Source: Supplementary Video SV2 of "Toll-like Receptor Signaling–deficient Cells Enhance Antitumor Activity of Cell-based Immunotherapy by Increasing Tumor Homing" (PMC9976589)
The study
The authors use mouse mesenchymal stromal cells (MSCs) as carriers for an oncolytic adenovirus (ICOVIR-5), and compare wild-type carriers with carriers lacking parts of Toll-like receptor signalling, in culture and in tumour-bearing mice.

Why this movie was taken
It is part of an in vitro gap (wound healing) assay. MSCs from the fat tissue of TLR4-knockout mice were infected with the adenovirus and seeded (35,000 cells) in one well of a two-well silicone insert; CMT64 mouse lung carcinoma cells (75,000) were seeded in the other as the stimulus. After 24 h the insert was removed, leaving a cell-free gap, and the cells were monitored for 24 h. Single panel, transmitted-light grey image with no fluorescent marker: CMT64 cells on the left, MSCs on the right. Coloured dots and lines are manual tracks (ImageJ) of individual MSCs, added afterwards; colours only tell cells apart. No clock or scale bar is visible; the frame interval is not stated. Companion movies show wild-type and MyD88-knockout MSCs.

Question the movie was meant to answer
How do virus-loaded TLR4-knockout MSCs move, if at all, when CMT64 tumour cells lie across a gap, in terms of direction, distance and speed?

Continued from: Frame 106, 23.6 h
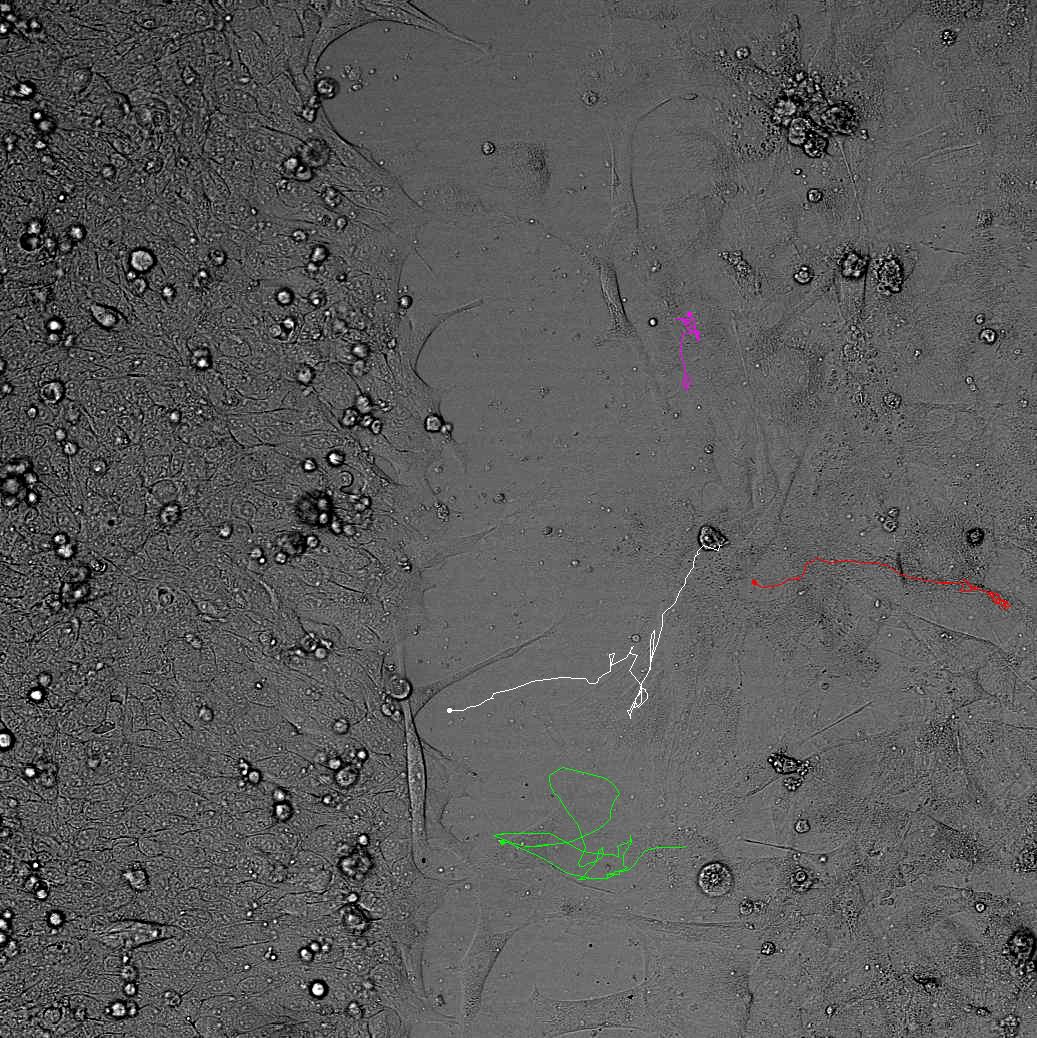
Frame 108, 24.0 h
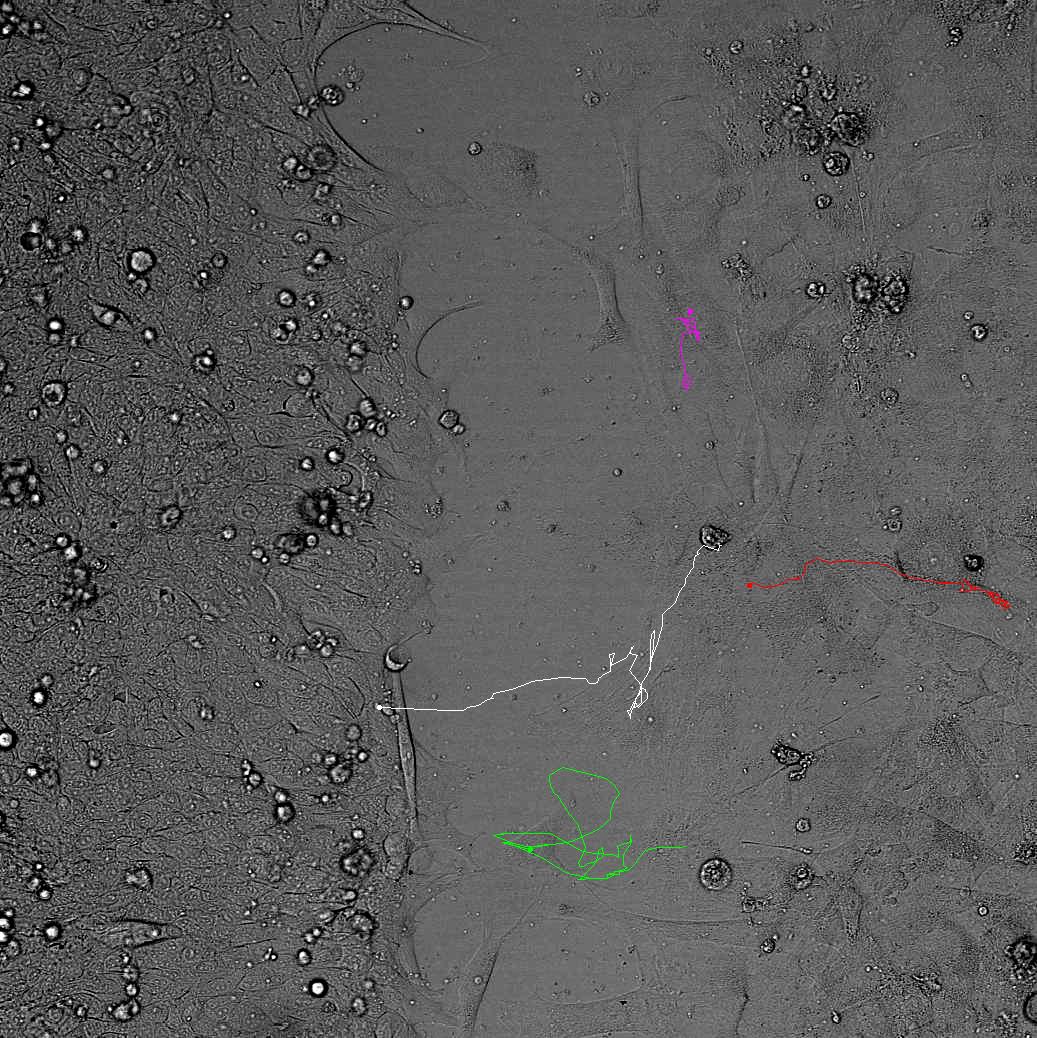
The assay ends with one more TLR4-knockout MSC reaching the tumour. The cell that zigzagged along the edge finishes its straight run, moving faster after about 23.8 h until its marker lies inside the CMT64 border. A long process trailing back into the gap disappears by 23.8 h. If it was this cell's tail, release of rear adhesions would let myosin pull the body forward; a CMT64 process retracting is the alternative. The slender border cell narrows, and the loose rounded body at its tip, the one the leading pair met in the gap, shifts along the margin, so that cell is probably under tension and pulling on it.

The looping cell reverses by about 23.8 h, so the tumourward turn I reported at 23.6 h was brief. The rear cell only creeps, and the remaining upper tracked cell holds still. The thick spindle flattens and spreads a broad foot, so it was a contracted, living MSC.

TLR4-knockout carriers can therefore cross, but with very uneven persistence. Much of the gap stays open, and whether TLR4 loss alters speed or direction requires comparison with wild-type and MyD88-knockout cells.

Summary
TLR4-knockout MSCs migrate by a stop-and-go cycle: the front extends and grips, then the body follows, probably through actin-driven protrusion and myosin contraction. For the first 1.3 h they mostly probed, extending and withdrawing processes while bodies barely moved. From about 1.8 h some lower-margin cells advanced, but by 5.8 h several slid along the edge in opposite directions, probably guided by neighbours. Sustained polarity came late. Two leaders turned gapward by about 11 h, sped up after 12.6 h and reached the CMT64 border by 17.3 h. A follower arrived by 19.3 h, the mid-margin group around 20 h, the bottom cell by 22.0 h, an upper leader by 22.4 h and a final zigzagging cell by 24.0 h. Others looped, retreated or stayed put, and some untracked MSCs swelled, collapsed or fragmented. CMT64 cells crawled too, moving their border across roughly two fifths of the original gap, so the MSCs had less far to travel. Parts of the gap remained open.

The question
Partly answered. TLR4-knockout MSCs do move, and several reach the tumour, so TLR4 is not required for crossing. Direction is mixed: edge-parallel at 5.8 h, tumourward in the leading pair at 14.1 h, and at 24.0 h one straight crossing beside a looping path and a nearly stationary cell. Crossing cells travel about 0.7 to 1.15 original gap widths toward the tumour, counting their run-up behind the edge; the rear cell covers about 0.7 without leaving the MSC side. Speed is intermittent: the mid-margin group circles for hours, then covers about 0.3 of a gap width between 19.5 and 20.2 h. Absolute speeds need a scale and confirmed frame interval. Attraction is plausible but not separable from release into open space. In the companion movies some wild-type and MyD88-knockout MSCs also pause, detour and cross, and the CMT64 border advances much less in the wild-type field, so one field per genotype cannot show an effect of TLR4 loss. In other work, TLR stimulation sped human MSCs briefly but was reported to slow mouse ones (PMC2859930).

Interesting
First, several MSCs polarize only after hours of circling or sliding, then run fairly straight; the mid-margin group runs at 19.3–20.0 h. A tumour signal may strengthen as the border approaches, or one front may finally dominate. The delay is clear, its cause uncertain. Tumour-free wells, conditioned medium and chemokine-receptor blockers would test this.

Second, MSCs die in more than one way: an edge cell blebs by 1.3 h and later grows a clear bubble, two round into spheres at about 4.5 h and collapse within about an hour, and one fragments at 18.8–19.3 h. Such losses could reduce the number of carriers. Viral lysis is an unlikely cause, because mouse fat-derived MSCs did not amplify ICOVIR-5 or show its cytopathic effect (PMC5542197); apoptosis, detachment or membrane rupture after handling fit better. Uninfected controls and caspase and membrane-integrity dyes would help.

Third, CMT64 cells send long, tapering arms into the gap, and slender cells line their border at 24.0 h. MSC signals might promote this, or it may be ordinary edge release. The advance is clear, but the slender cells' identity is not: they could be tumour cells or arrived carriers. Differentially labelled populations and CMT64 facing an empty well would separate these.

